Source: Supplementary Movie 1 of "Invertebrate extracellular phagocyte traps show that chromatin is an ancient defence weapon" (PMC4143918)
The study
The authors take blood cells (haemocytes) from the shore crab Carcinus maenas, and defence cells from a mussel and a sea anemone, treat them with stimulants such as PMA, and ask whether they release nuclear material in a controlled way, as mammalian neutrophils do, and what role this might play in defence.

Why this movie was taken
It is a test of what the stained material in PMA-treated cultures is made of. Hyaline cells, one of four crab haemocyte types, were separated and cultured as a monolayer in ML-15 medium with 0.1 µM PMA for 24 h; DNAse-1, an enzyme that cuts DNA, was then added (100 U/ml). The cells are live and unfixed, at 10 °C. Green is Sytox Green, which binds DNA but enters only cells whose membrane is damaged, so it marks dead cells or exposed nucleic acid. Single panel, confocal time-lapse over 280 min, about 15 distinct frames; frame interval not stated, no clock printed. Scale bar 300 µm.

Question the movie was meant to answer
What happens, if anything, to the Sytox Green-stained material over time in the presence of DNAse-1?

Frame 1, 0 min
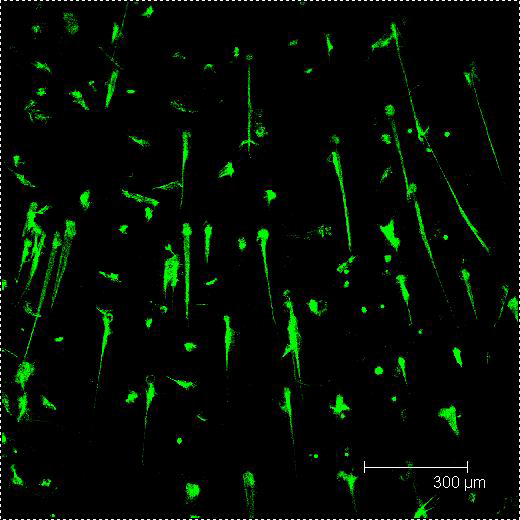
Crab hyaline cells are phagocytic haemocytes that patrol the blood and engulf microbes. Here they have had 24 h of PMA, which in mammalian neutrophils activates protein kinase C and the oxidative burst, leading to chromatin decondensation and release as sticky extracellular traps. Healthy cells exclude Sytox Green, so any intact haemocytes in this monolayer go unseen; only exposed nucleic acid or the nuclei of leaky cells show.

Many cells have already lost containment of their nuclear material. Stained heads trail tapering strands commonly 100–300 µm long, some longer, far beyond the size of a haemocyte, so this material must lie outside the cells. Most strands point the same way, which suggests that fluid movement, perhaps when medium or enzyme was added, combed out anchored, flexible chromatin; crawling cells would not align like this. Other cells show only compact spots or ragged clumps, probably nuclei of permeable cells or chromatin that has swollen without being drawn out. The stain alone cannot separate regulated release from death and lysis.

DNAse-1 now tests the scaffold. If DNA holds the strands together, they should thin, break and lose stain, probably before the compact, histone-packed nuclei. Bleaching or washing away could also dim them, and no enzyme-free control is in view.

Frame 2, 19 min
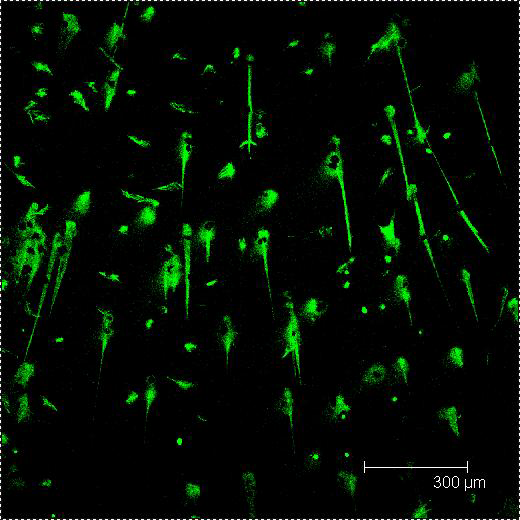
The exposed chromatin is loosening before it disappears. Many compact heads and clumps have swollen into soft-edged clouds, some about 50–70 µm across, while most long strands keep their position and length. Total stain outside the compact nuclei rises slightly, so little DNA has yet been lost. DNAse-1 probably cuts the linking stretches that hold chromatin together; in mammalian traps it prefers such DNA to DNA bound in nucleosomes (PMC10242134). Continued PMA-driven decondensation, or lysis of more nuclei, could look the same.

One cell gives way outright: the largest bright round nucleus has opened into a hollow halo more than 50 µm wide, so compact chromatin can be exposed within 20 min. A second small nucleus is starting to shed a faint halo.

Rounded gaps, about 20–30 µm across where clear, have opened beside several heads, a few of which already carried faint rings. They may be cell bodies or vesicles that exclude Sytox Green, now outlined by spreading chromatin, or patches already digested.

A few strands have lost their faint tips or show gaps, including one between a head and its tail, which fits early cutting. My expectation that strands would go first is not borne out: so far the heads change most. Many other small compact spots are as bright as before or brighter, which argues against general bleaching; their DNA is probably still shielded by histones or membrane.

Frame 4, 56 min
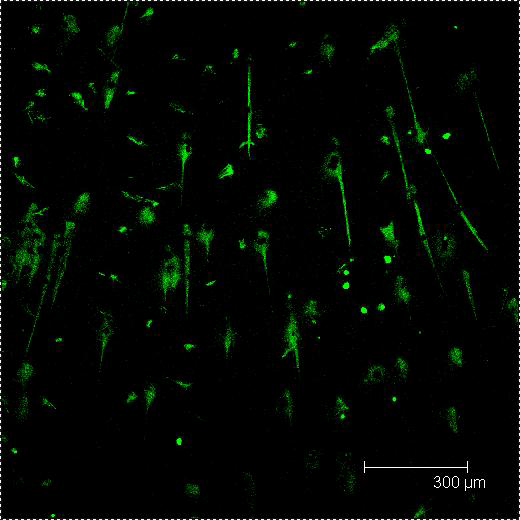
The enzyme is now probably cutting released chromatin across the whole culture. Clouds, heads and strands all thin out, faster after about 37 min, yet the strands keep their course and lose mainly their fine tips and some weak stretches. Staying in place while dimming fits piecemeal digestion of anchored fibres, with short fragments diffusing away, better than wash-off. The thickest strands resist longest, presumably because they hold more DNA.

Small round nuclei hold their stain, and several beside the long strands brighten. Two cells that showed nothing at 37 min now have stained spots. Uniform bleaching or focus loss cannot explain fading beside such gains. These cells are probably taking up dye as their membranes fail, while their DNA remains packed or enclosed.

More compact nuclei give way: at least three become wide, faint haloes by 37 min, and two of these are nearly gone by 56 min. Cells are thus still exposing chromatin during digestion, by delayed PMA-driven release, simple lysis, or DNAse entering leaky cells.

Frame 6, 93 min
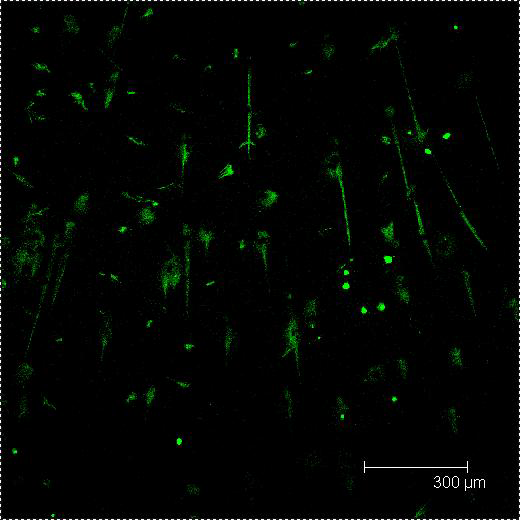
The released chromatin keeps being digested in place, with more lost after about 75 min than before. The wide haloes left by burst nuclei fade most, losing about half their stain, and the faintest are almost gone. Clouds and long strands lose a similar share, about a third for most, so digestion is not clearly selecting one over the other; the spread-out haloes simply have least DNA per area to lose. The strands keep their course but turn grainy, and one of the longest has lost its fine end. Breaks that opened earlier stay at the same points, as expected of cut but anchored fibres; the fine graininess may only be weak stain near the detection limit. Proteins bound to the chromatin may hold the remnants together.

Several clumps keep a sharper core as their diffuse surroundings thin, probably because dense, histone-rich chromatin is harder for the enzyme to reach. Around one strand's head, the stained rim outlining a rounded gap has disappeared, so that gap was bordered by digestible chromatin, though what filled it remains unknown.

The compact round nuclei hold their stain, and a few brighten, including one that was faint at 56 min. More dye is probably entering cells with failing membranes while their DNA stays protected.

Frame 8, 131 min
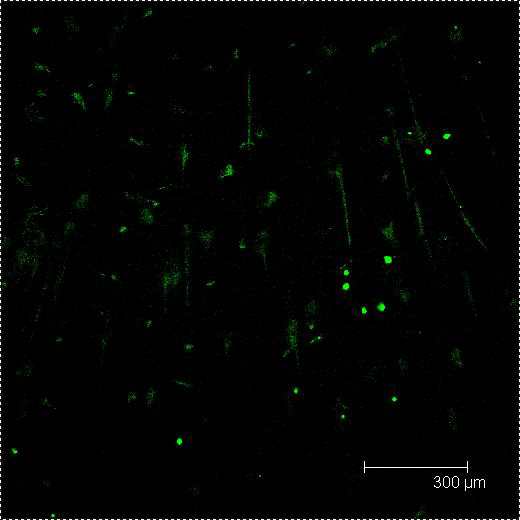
Digestion of the old chromatin and exposure of new nuclear DNA are running side by side. The released clouds and strands thin throughout the interval. The paired strands beside the large tangled patch are reduced to scattered grains, while thicker strands dim but keep their course, as expected if anchored fibres lose DNA piecemeal.

Meanwhile more cells lose containment. One nucleus that first took up stain by 56 min and brightened until 112 min has become, by 131 min, a faint halo roughly 40 µm wide around a tiny remnant. Leakiness to dye thus came well before the burst. So quick a spread suggests that its membrane or chromatin packing then failed and the DNA swelled within reach of the enzyme. Another nucleus, unstained at 112 min, now shines brightly, probably because its cell's membrane has just let Sytox Green in. Next to a small spot a second stained lobe builds up, making a short two-part streak slanted across the main strand direction. This may be chromatin drawn from the spot or another nucleus taking up dye; either way the original combing flow did not stain it.

Delayed PMA-driven release or ordinary lysis could explain these late events. Most bright round nuclei still persist, so bleaching remains a poor explanation for the general fading.

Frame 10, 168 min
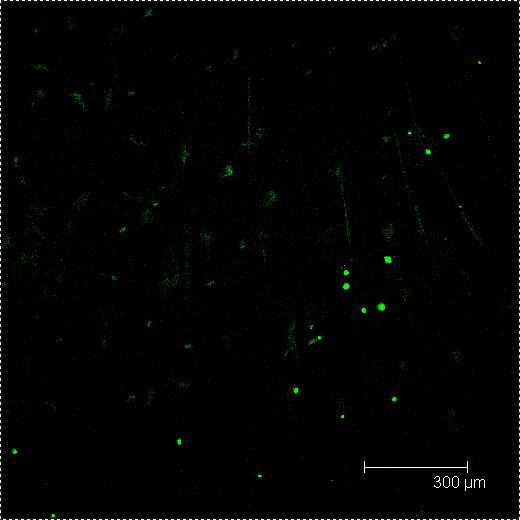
DNAse-1 has now removed most of the released chromatin: about a tenth of the stain present outside the compact nuclei at 19 min remains. The large tangled patch is reduced to scattered grains, the paired strands beside it have almost vanished, and the long strands survive mainly as faint, dotted middle stretches along their old paths.

The nucleus that had swollen into a halo by 131 min lost its central remnant by 149 min and is barely detectable at 168 min. Its stain halved about every 20 min, while strands since 56 min have halved about every 27–45 min and clouds at much the same pace. Freshly loosened chromatin is therefore perhaps somewhat easier to cut, but long strands last mainly because they began with far more DNA.

The enzyme may also be reaching enclosed DNA. Two bright round nuclei shrink and lose about a quarter of their stain by 168 min, without any halo, and several smaller spots among the clouds fade, so compactness only partly protects DNA.

Two tiny nuclei and the short slanted streak brighten meanwhile, probably as failing membranes admit more dye or expose more DNA. This is better evidence against uniform bleaching than the steady bright nuclei, since those may be saturated.

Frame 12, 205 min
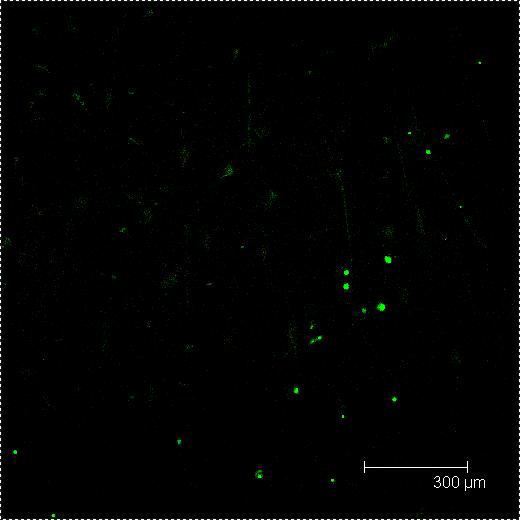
Digestion of the released chromatin is nearly complete, and the enzyme now seems to be reaching DNA inside more compact nuclei. The clouds are faint scatters of grains and the long strands barely traceable dotted lines, still on their old paths; one strand's last bright lower stretch loses nearly half its remaining stain after 187 min.

Three round nuclei dim and become ragged without forming a visible halo. Two of them were already shrinking by 168 min; the third weakens by 187 min and falls further by 205 min, while close neighbours stay bright. DNAse-1 has probably entered these leaky cells and is cutting DNA in place, a gentler route than the abrupt swelling seen earlier. For such nuclei, protection is delay rather than escape. Simple leakage or condensation of already damaged chromatin is not excluded.

Other cells are still failing. One tiny nucleus enlarges slightly, then by 205 min becomes a stained ring about 25 µm wide around a bright remnant, perhaps loosened chromatin still confined by the cell's edge. Another nucleus, barely stained at 168 min, is bright by 187 min, probably as its membrane admits dye.

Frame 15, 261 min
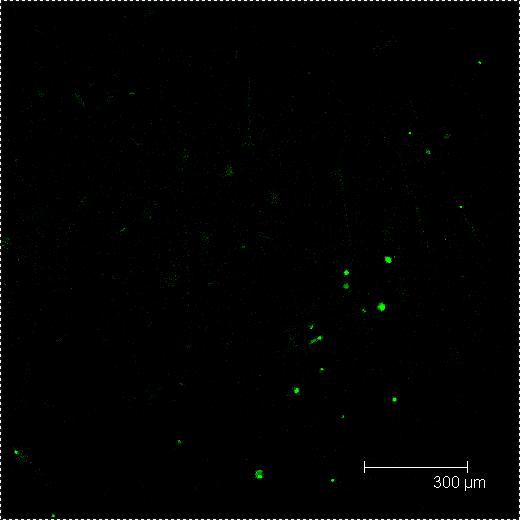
DNAse-1 has nearly finished with the released chromatin and is now reducing more compact nuclei from within. The clouds and long strands are sparse grains, still on their old paths. The round nuclei called ragged earlier shrink to faint specks, and others follow: the lower of two neighbouring nuclei dims clearly by 261 min while its partner stays bright. Such differences between neighbours probably reflect how leaky each cell is to the enzyme, or how tightly its chromatin is packed.

Cells are still losing containment. One nucleus, compact at 224 min, has by 261 min spilled a diffuse, one-sided cloud about 40 µm long while keeping a bright head, probably chromatin escaping through a local breach. A nucleus barely detectable at 224 min is bright by 261 min, presumably as its membrane admits dye.

The ringed nucleus fills in by 224 min and stays bright without spreading, which supports confinement by the cell's edge. Regulated release and lysis remain indistinguishable here.

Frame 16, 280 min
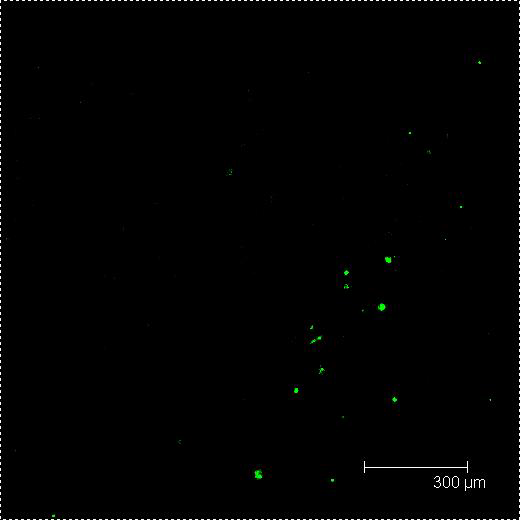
By 280 min almost no released chromatin remains stained: the long strands and clouds are gone apart from a few grains in one clump. Their sudden disappearance may be exaggerated, because the empty background also clears at this step and video compression can hold faint residues and then drop them. The slower fading before it is the safer evidence.

The nucleus that had spilled a one-sided cloud by 261 min has lost both cloud and bright head, so once breached it was probably digested within about 20 min, though detachment is possible. The lower of the paired nuclei is now ragged, and one small nucleus has brightened and loosened into a patch about 20 µm wide. The slanted streak keeps its two lobes, with less stain between them. Several round nuclei remain bright, presumably with DNA still shielded.

Overall, the extracellular strands and clouds behave as DNA scaffolds. Without an enzyme-free control this stays an inference, and it does not show whether release was regulated.

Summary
Crab hyaline haemocytes are phagocytic blood cells. After 24 h of PMA, many had lost containment of their chromatin, by regulated release or lysis. Sytox Green showed it at 0 min as clumps, heads and aligned strands, commonly 100–300 µm long and therefore outside the cells. DNAse-1 presumably cut this chromatin in place. By 19 min heads and clumps had loosened into clouds, some around rounded gaps, with little stain yet lost; by 56 min clouds and strands were thinning. From then to 168 min both roughly halved every 27–46 min. Strands kept their paths while dimming, as expected of anchored fibres losing DNA fragments. About a tenth of the released material's stain was left at 168 min, and almost none at 280 min.

Meanwhile other cells failed. Some compact nuclei swelled into haloes, the first by 19 min, and faded; one burst and nearly vanished between 112 and 168 min. Others faded without spreading, two from about 168 min and more later, probably as enzyme entered leaky cells. New nuclei became stained from 56 min onward, and several compact nuclei were still bright at 280 min, presumably with shielded DNA.

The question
The stained extracellular material disappears with DNAse-1 present. Clouds and strands abundant at 0 min are thinner at 56 min, faint at 131 min, sparse at 205 min and almost absent at 280 min. DNA therefore probably forms their scaffold. Nuclei that brighten or newly stain, clear at 56, 131 and 205 min, argue against uniform bleaching or focus loss, and fading along unchanged paths argues against simple wash-off.

The answer is clear for what happens and partial for why. No enzyme-free or inactivated-enzyme control is shown. The companion movie of sea anemone cells, also with DNAse-1, shows similar fading in place but is not a control either. In salmon neutrophils, where untreated wells were compared, DNAse-1 did remove Sytox Green-stained webs (PMC8653909). Lost stain need not mean that any protein framework went too. The movie cannot show whether release was regulated or useful in defence.

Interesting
1. Strands stay visible beyond 131 min, whereas one fresh halo nearly vanished within an hour. Most of this reflects how much DNA each began with: strands and clouds fade at similar rates, and haloes of burst nuclei only somewhat faster, with half-times of about 20–35 min. Protein coating may add some protection to strands. Confident of the difference in persistence, unsure of any difference in digestibility. Test: stain for histones and compare unsaturated decay rates after protease or mild salt treatment.

2. Compact nuclei differ in fate: abrupt swelling, fading in place, or persistence. One that burst had taken up dye over 50 min before, so dye entry can come well before loss of containment. This could reflect regulated release versus membrane leakage. Confident of the fates, unsure of the mechanism. Test: follow membrane and histone labels with fluorescent DNAse, with and without PMA or an oxidative-burst inhibitor.

3. Several nuclei brighten as released chromatin disappears. I attributed this to failing membranes, but digestion may also free Sytox Green to bind elsewhere. Newly stained nuclei favour membrane failure; already stained ones could reflect either. Low confidence. Test: vary dye concentration, add an independent membrane-integrity marker, and include enzyme-free cultures.

